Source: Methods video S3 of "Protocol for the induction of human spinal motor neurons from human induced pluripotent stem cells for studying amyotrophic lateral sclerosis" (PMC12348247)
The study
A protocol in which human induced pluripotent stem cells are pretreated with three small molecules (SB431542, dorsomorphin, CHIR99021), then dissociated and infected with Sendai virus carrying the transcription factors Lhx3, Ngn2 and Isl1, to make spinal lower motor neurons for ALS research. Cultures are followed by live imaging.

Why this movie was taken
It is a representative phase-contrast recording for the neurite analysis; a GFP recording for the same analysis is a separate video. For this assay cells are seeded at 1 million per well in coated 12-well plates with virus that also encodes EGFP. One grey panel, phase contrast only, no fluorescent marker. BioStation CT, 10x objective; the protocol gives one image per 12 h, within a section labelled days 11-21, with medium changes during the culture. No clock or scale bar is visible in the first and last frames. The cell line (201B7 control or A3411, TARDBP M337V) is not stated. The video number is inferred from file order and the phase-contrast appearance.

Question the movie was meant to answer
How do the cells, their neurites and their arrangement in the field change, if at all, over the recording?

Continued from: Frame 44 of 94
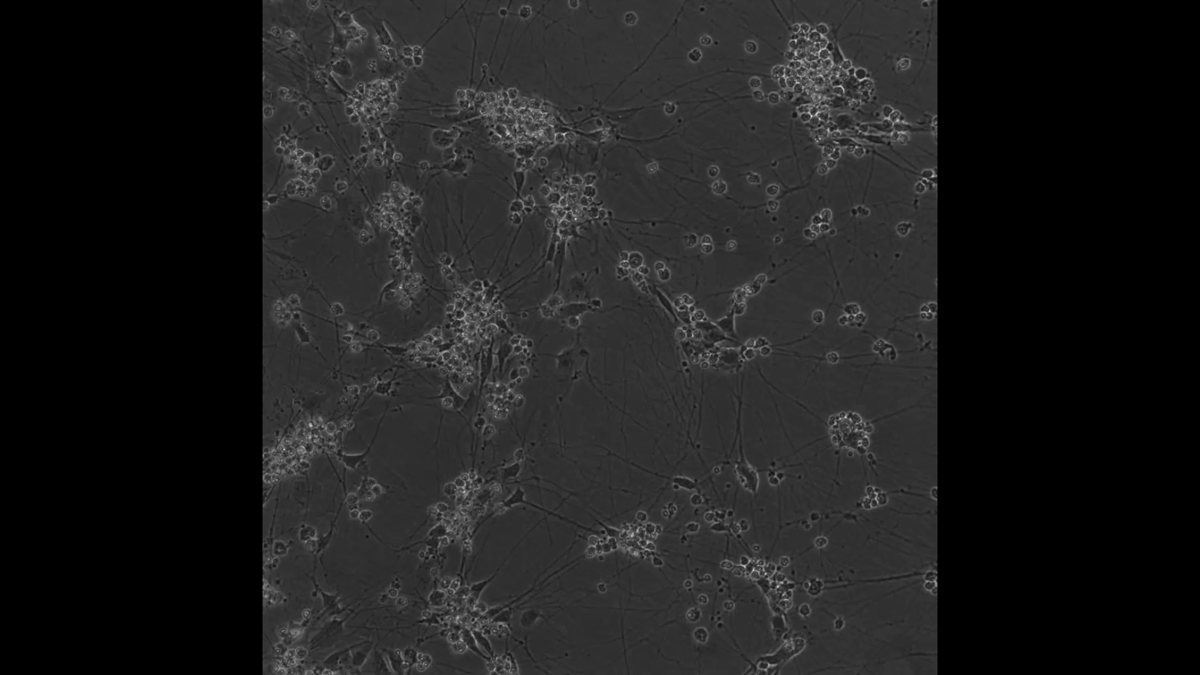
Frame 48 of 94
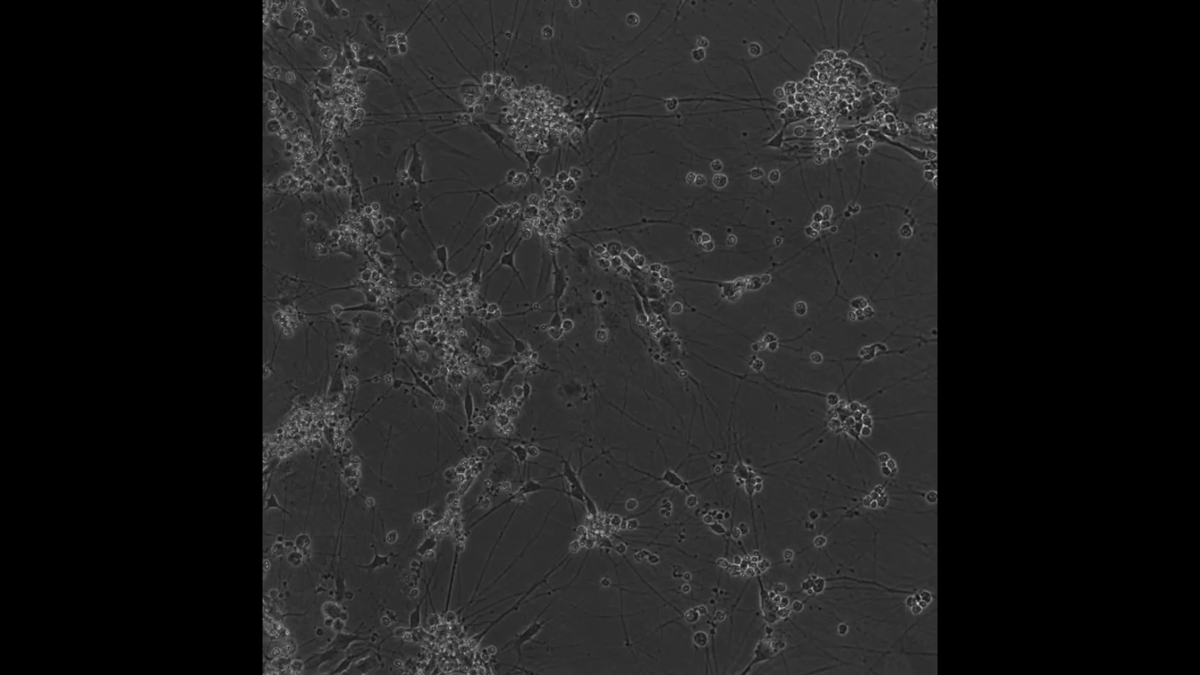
The neurons are spreading some groups along neurites while compacting others, again within one image change of about 12 h. Spindle-shaped and star-shaped cells have reappeared on the neurites between the left hub and the central clump, where the last frame showed few bodies. This suggests, without tracing any cell, that neurites serve as tracks on which somata come and go. The hub itself has loosened.

The upper cluster has rounded from its oblong toward a ball, and the upper-right one has also become rounder. Long, nearly straight neurites now run side by side between them, which fits taut strands held apart; in other neurons, adhesion zips axons together while tension opposes it (PMC5478281). The bottom clump has shifted and gathered, with taut neurites fanning up to the lower-centre ball.

The right-hand group with its new bridge has broken up: one arm is now a file of cells, the other a small separate knot. The cell below stays in place, with rounded cells beside it and a clear link to the group beneath, so it probably holds through other anchors. Isolated cells nearby barely move, again arguing against drift.

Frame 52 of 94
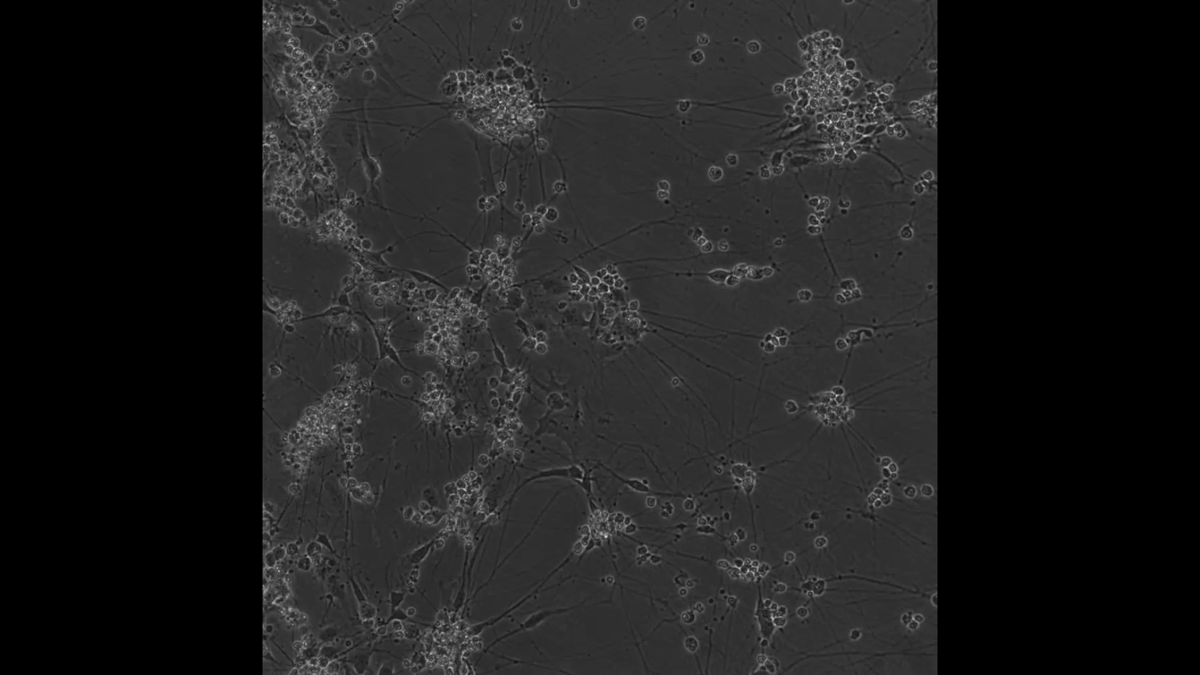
The neurons are separating one pair of groups while drawing others together, within one image change of about 12 h. The upper ball has moved left and the central clump has moved down and left, against the left hub. Between them a gap has opened, crossed by several near-parallel neurites with a few rounded somata on or beside them. Probably these neurites stretched, or grew under tension, as the somata parted; some may already have lain hidden beneath the cells. The spindle- and star-shaped cells that stood between hub and central clump are mostly no longer distinct, perhaps absorbed as the groups met.

The file of cells right of centre has shortened into a compact group with neurites fanning right and downward, and the right-hand cluster has become a tighter, radiating ball. The upper-right cluster, by contrast, has lengthened, leaving parallel bundles exposed along its lower side.

The lower-centre ball and several isolated cells hold their places, so clusters move individually. Neurite continuity again outlasts soma arrangement.

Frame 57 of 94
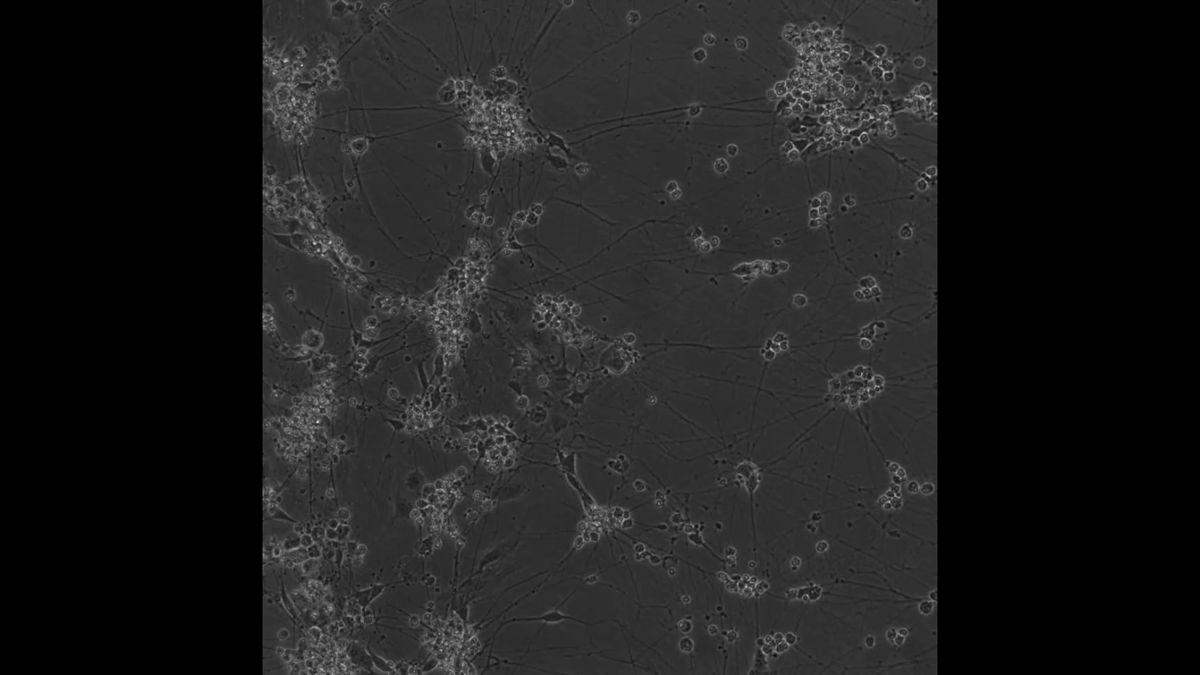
The neurons are fusing two central groups while pulling the neighbouring left-hand column apart, within one image change of about 12 h. The two adjoining central clumps have merged into one elongated mass, still linked by a narrow strand of cells to the column. That column has parted into an upper ball and a lower diagonal band, with vertical neurites left bridging the gap, so links again outlast the soma arrangement.

Right of this mass, a formerly single cluster has split in two, exposing flat cells between. The fan of fine neurites on its right side has given way to one thicker, straight cable reaching a small group. Probably neighbouring processes have zippered together by adhesion between their shafts; in other neurons tension opposes zippering (PMC5478281), so a shift in the cluster's pull may have let adhesion win here. The parallel bridges between the two upper clusters also now run obliquely, meeting spindle-shaped cells at the left cluster's edge, which suggests a shifted anchorage.

Lower down, a long arched process has disappeared, though its probable parent cell still extends from the lower-centre ball; retraction or detachment fits. Isolated cells barely move.

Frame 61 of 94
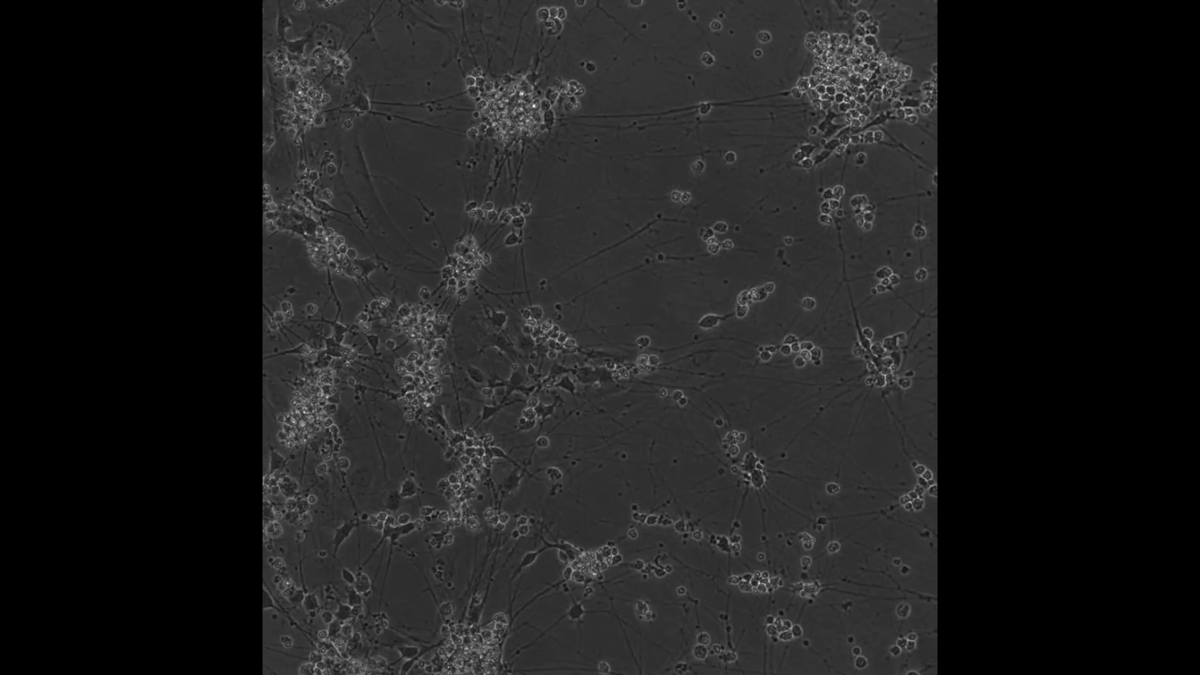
The neurons are undoing the central fusion within one image change of about 12 h, so my last note's "fusing" described a passing contact. The elongated mass has parted into a small ball and a longer column below it, still joined by neurites. The separate clumps beneath have meanwhile merged into a chain continuing that column downward. Probably neurites pulling in different directions part weakly adherent somata in one place and draw them together in another.

To the right of the column, somata have cleared from several star-shaped and spindle-shaped cells. The straight cable there has loosened into fainter strands, while the small group it reached has spread into a row. The link itself survives: the companion EGFP recording of this field shows at least two labelled neurites still running that way, so the cable probably unzipped rather than broke. Farther right, a thick vertical process now runs into a loosened cluster, probably a newly bundled route. The two upper clusters have rounded up and remain bridged.

Isolated cells share a slight sideways offset, so only these larger, unequal movements count as rearrangement.

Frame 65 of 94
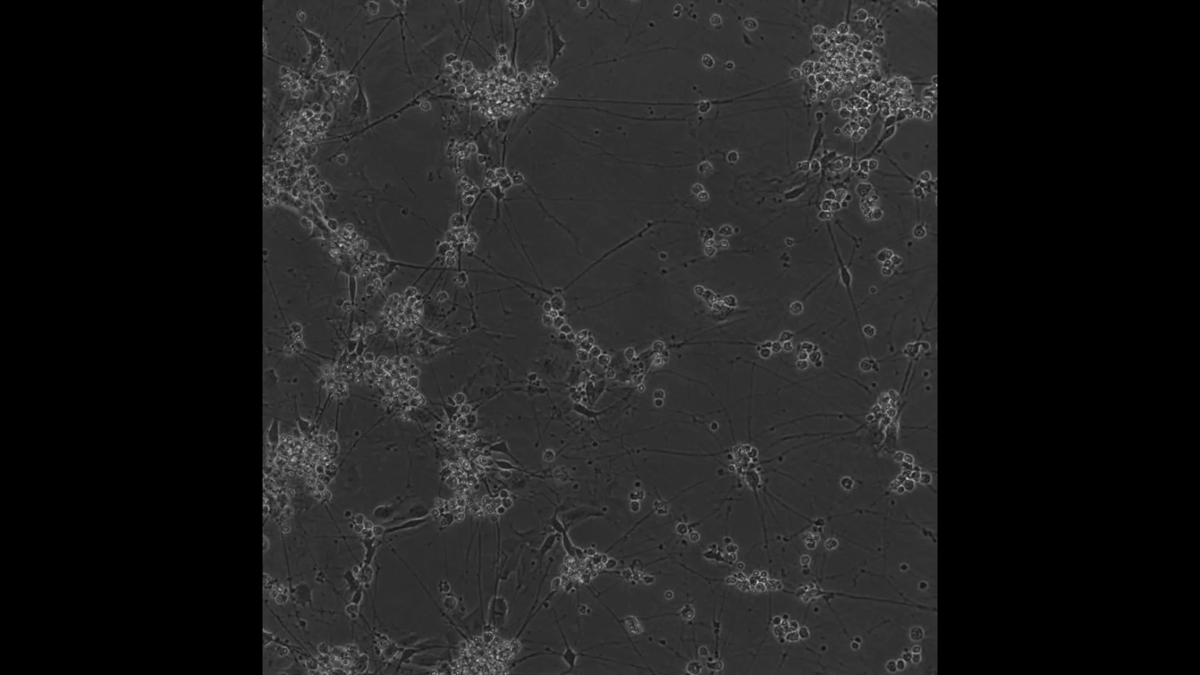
The neurons are spreading along some neurites and regrouping elsewhere, within one image change of about 12 h. Neurites below the upper ball, left of centre, now carry strings of somata, while the column under them has parted into separate clumps. To the left, the upper group has gathered into a denser mass, and its links to that ball now appear as one thick oblique cable, probably bundled. A long, dark process newly runs from the left-hand diagonal group to the central string, where star-shaped cells are mostly no longer distinct. Outgrowth, bundling and stretching all remain possible.

On the right, the thick vertical process has straightened and carries a spindle-shaped soma midway, while the cluster at its foot has moved down and shrunk. The soma probably moved along the process, which may be that cell's own neurite, so my "newly bundled route" was too specific.

The lone cell on the upper bridge stays put, so these movements are local.

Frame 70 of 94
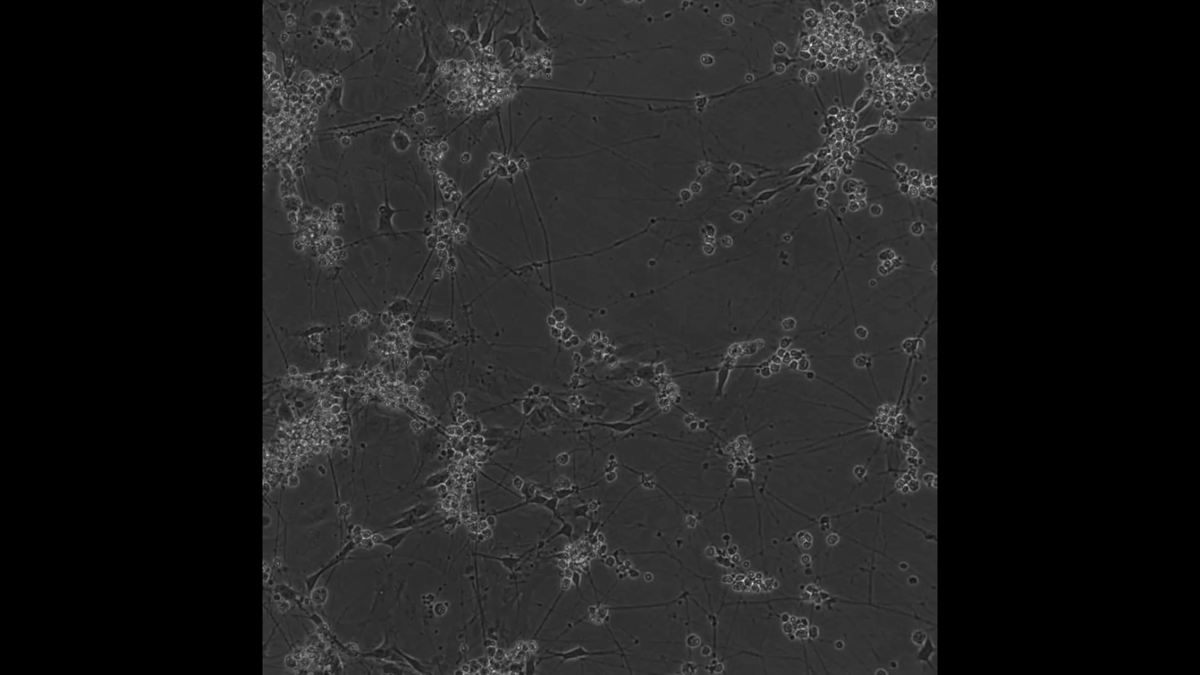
The neurons are pulling the left-hand network apart into separate groups still tied by neurites, within one image change of about 12 h. The upper mass has gathered into a denser cluster, and the diagonal arm below has thinned to a file of somata ending in a small ball. Fine neurites fan from that ball across a new gap to the lower groups, where somata have closed up. A star-shaped cell now stands on the cleared substrate. The long, dark process from this arm has given way to a thinner, shorter link from the ball to the central string, while a fibre beyond the string still runs on to the right, now less steep. Probably the arm's somata drew back and the route thinned and reattached, rather than vanishing outright.

On the right, somata and aligned spindle-shaped cells now string down from the upper cluster. The spindle-shaped soma is no longer midway along its vertical process, yet a thin fibre remains there, which favours soma movement along an existing neurite. The cluster near its foot has tightened into a radiating ball. In the companion EGFP recording of this field, labelled neurites converge there with no clear labelled soma, so its rounded cells probably sit on a neurite crossing, and some of the radiating neurites may belong to somata elsewhere.

The lone cell on the upper bridge holds its place, again arguing for local tension and adhesion.

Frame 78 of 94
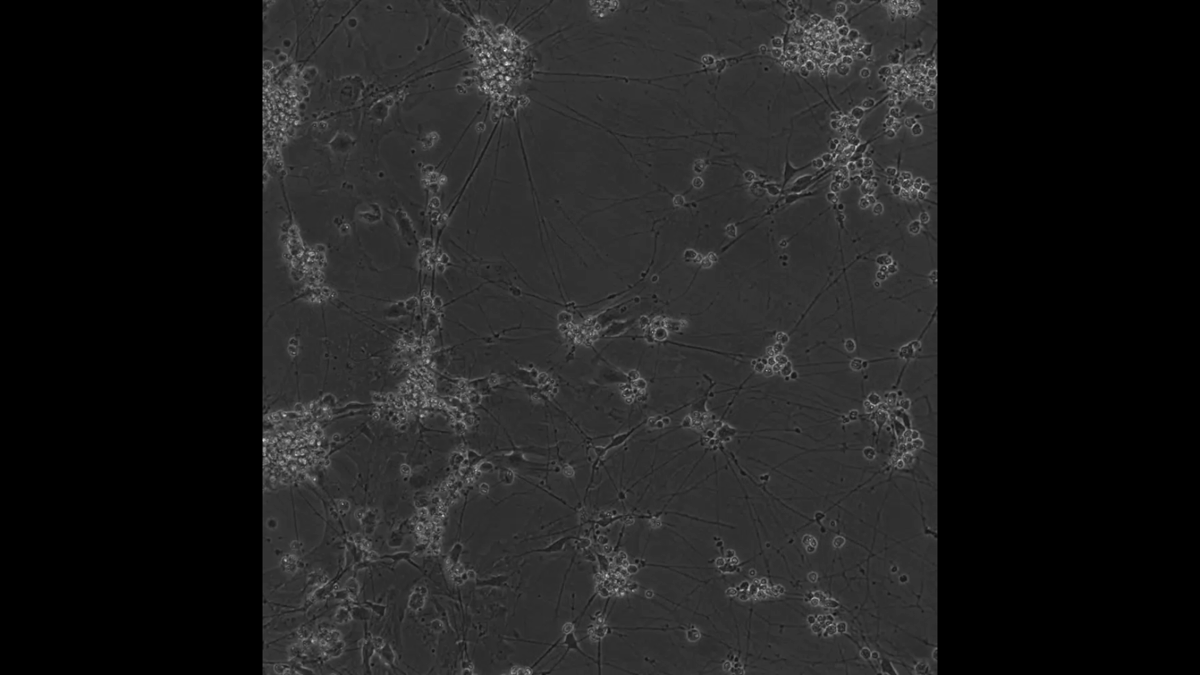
The neurons are drawing somata into a tighter upper hub while exposing long neurites beneath it, over two image changes, about a day at the stated spacing. The small knot below the upper ball persists through the first change, then is no longer separate as the ball lengthens toward it. Neurites that met at the knot now run from the ball to lower groups, probably because its somata moved up along them into the cluster.

On the left, lower somata first gather into a compact, triangular clump tied to the mass beside it, then loosen again as a gap opens between the clump and the column below. In the centre, a string of cells contracts into discrete clumps.

The right-hand radiating ball has opened into a chain, so its tightening was temporary. The bridge from the upper ball has straightened and its lone cell has moved with it, so that cell was not the fixed reference I took it for. Isolated cells lower right barely move, which still argues for local forces.

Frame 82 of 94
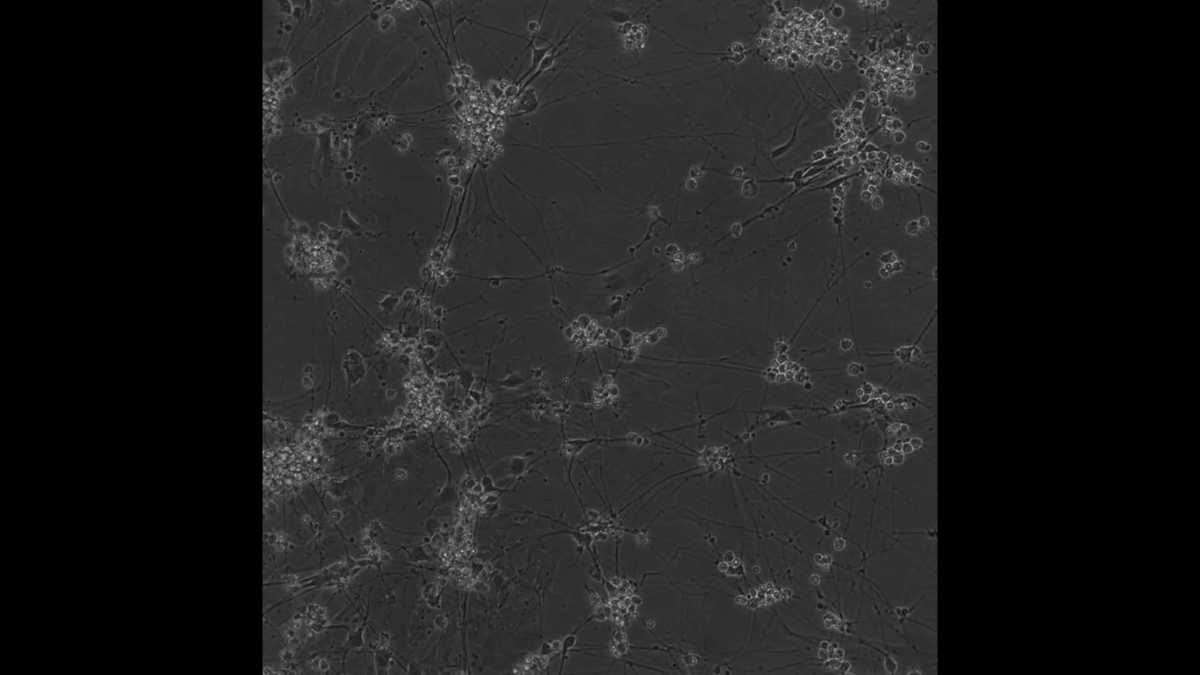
The neurons are relaxing one set of neurites while keeping another taut, within one image change of about 12 h. The upper ball has moved down toward the column below it. The oblique bundle between them is shorter and steeper but still straight, and most scattered somata along the column's upper end are gone, probably gathered into the ball or the clump below. The long, straight fan to the central clump has given way to thinner, bent neurites meeting at a junction with a fibre from the column. Probably the fan slackened and its strands were caught and rerouted by adhesion to other neurites, though some may have retracted.

Star- and spindle-shaped cells now stand at the ball's upper edge, where somata have cleared, and the bridge to the upper-right cluster is bent, so the straightening in my last note was temporary.

Elsewhere, the left-hand group has rounded up, and the lower group right of centre has become a small ball with radiating neurites. Isolated cells on the right barely move, so these are local changes.

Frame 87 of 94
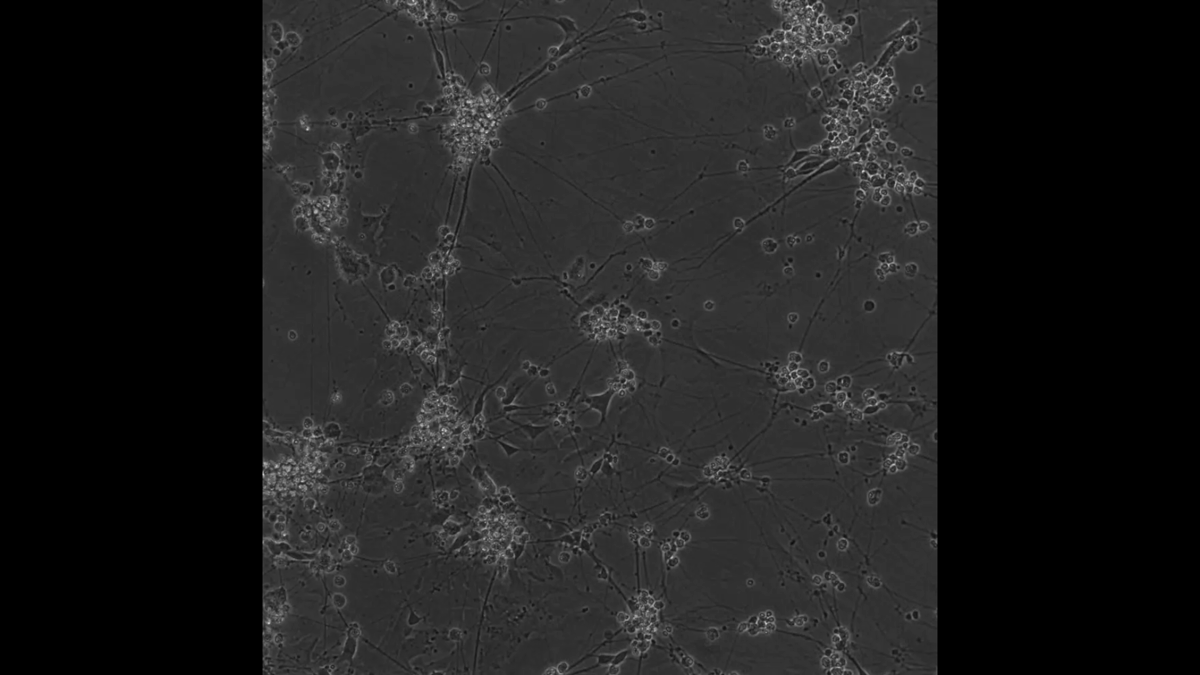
The neurons are condensing the lower left-hand column into two rounded clusters, within one image change of about 12 h. The upper mass has drawn in its trailing edge, and the elongated group below has become a ball displaced toward the centre. Beside the upper ball, star-shaped, triangular and spindle-shaped cells now stand on substrate where somata and tangled processes lay. Probably somata adhered into the ball while these flatter, better-spread cells kept their grip on the coating. In the companion EGFP recording of this field, the large star-shaped cell and a spindle-shaped one are bright, and labelled cells lay close to both places before, so these two were probably uncovered rather than newly arrived; the triangular cells show no clear signal and may be unconverted or weakly expressing. These cells are therefore a mixed group.

The highest ball stays almost in place and rounds up, with straight neurites radiating from it. Two descending strands that were bent now run straighter, so the slackening I described was temporary. Its lower bundle also persists, with a few somata along it. In the centre, the neurite junction has shifted and now links to the central clump.

The lower star-like knot has loosened and a long process beside it is gone, by retraction, detachment or rerouting. Small groups on the right barely move, so these remain local rearrangements.

